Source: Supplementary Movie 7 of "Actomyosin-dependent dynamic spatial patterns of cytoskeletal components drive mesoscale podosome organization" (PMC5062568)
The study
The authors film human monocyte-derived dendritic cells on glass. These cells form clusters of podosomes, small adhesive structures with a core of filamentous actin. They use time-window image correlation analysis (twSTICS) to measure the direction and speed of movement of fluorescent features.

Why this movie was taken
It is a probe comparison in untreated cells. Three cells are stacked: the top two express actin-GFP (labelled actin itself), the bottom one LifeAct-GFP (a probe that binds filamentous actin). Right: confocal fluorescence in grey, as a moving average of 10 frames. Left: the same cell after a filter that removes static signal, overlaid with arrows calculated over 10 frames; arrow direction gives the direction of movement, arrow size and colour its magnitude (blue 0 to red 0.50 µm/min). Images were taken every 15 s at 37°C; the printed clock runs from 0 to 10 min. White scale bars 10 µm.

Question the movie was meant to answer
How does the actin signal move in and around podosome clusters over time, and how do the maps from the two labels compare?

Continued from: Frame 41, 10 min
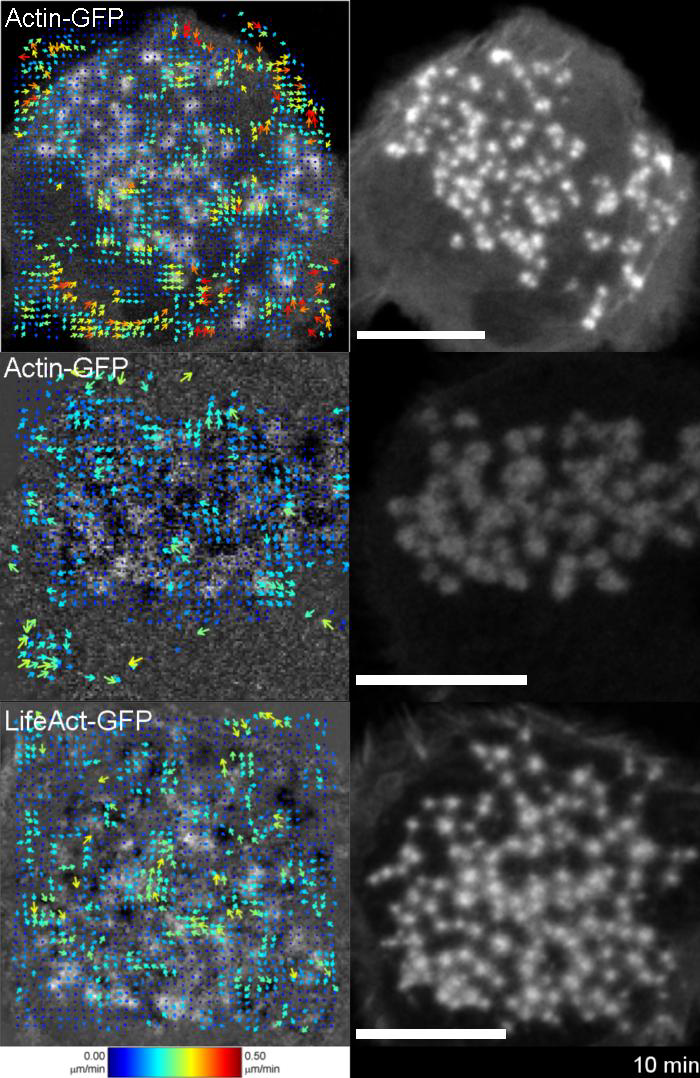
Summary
Podosomes grip the glass through actin cores. From other work, branched-actin assembly builds each core and contractile filaments link neighbours. All three clusters are established at 0 min. The middle and LifeAct clusters still occupy most of the same territory at 10 min; the top cell's cluster is heavily remodelled, with only about half its area overlapping. Patches of actin move together at about 0.1–0.3 µm/min and usually fade or turn within a minute or two: a curved flank path in the middle cell (1–2 min) and a side patch in the LifeAct cell (5 min). One interior LifeAct patch lasts from about 7 min to the end. In the middle and LifeAct patches where cores could be followed, most moved several times more slowly than the map, and some brightened or dimmed. Unsynchronised core growth and shrinkage therefore explains these vectors at least as well as pulls through linking filaments. The top cell loses podosomes steadily along one flank: a few beside the dark oval by about 2.5 min, a side group by 4.5 min, then a late punctum and the cluster's corner cores by 8 min. On the opposite side, single cores enlarge into groups and a thin actin sheet advances about 2.5–3 µm between 8 and 10 min.

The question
Partly answered. Actin moves in local patches with differing directions, rather than as one stream through the cluster (2, 5, 8 and 10 min). Both labels show this, and LifeAct patches reach speeds similar to those inside the actin-GFP clusters (5 and 10 min), so the pattern is unlikely to belong to one probe. The two actin-GFP cells differ from each other at least as much as the middle one differs from the LifeAct cell; the top cell is fastest, especially near its edge. One LifeAct cell cannot exclude modest probe effects. The maps cannot separate transport from turnover; other work reads such maps as waves of podosome growth [PMC10202956]. In the study's latrunculin A movie, slow vectors of about 0.1–0.15 µm/min remain inside the cluster after treatment, so the slowest vectors here say little on their own.

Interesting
1. The middle cell's crowded cores become separate puncta from about 5 min on: dark gaps grow from about 3% to 11% of the cluster while its outline stays put. Spacing may be relaxing, or some cores may be lost. Simple dimming would not open gaps relative to the mean signal, but a focus change could contribute. Confidence is moderate for the separation, low for its cause. Test: track cores in z-stacks with a vinculin marker, with and without myosin II inhibition.

2. Podosomes multiply locally. Near the top cell's margin, single cores become groups of several between about 5 and 8 min, and the LifeAct cell gains small puncta in its gaps from about 7 min (roughly 135 to 150 cores). Cores may split, or new ones may form beside old ones. Confidence is moderate for the increase, low for the route. Test: track individual cores at shorter intervals without averaging, and use mild Arp2/3 inhibition to see whether the increase stops.

3. The top cell clears podosomes from one flank and later extends an actin sheet on the opposite side. It may be polarising, or redistributing actin from lost cores, though the sequence could be coincidence. Confidence is high for both events, low for a link. Test: photoactivated actin released at the disassembling flank, compared across many cells that protrude.

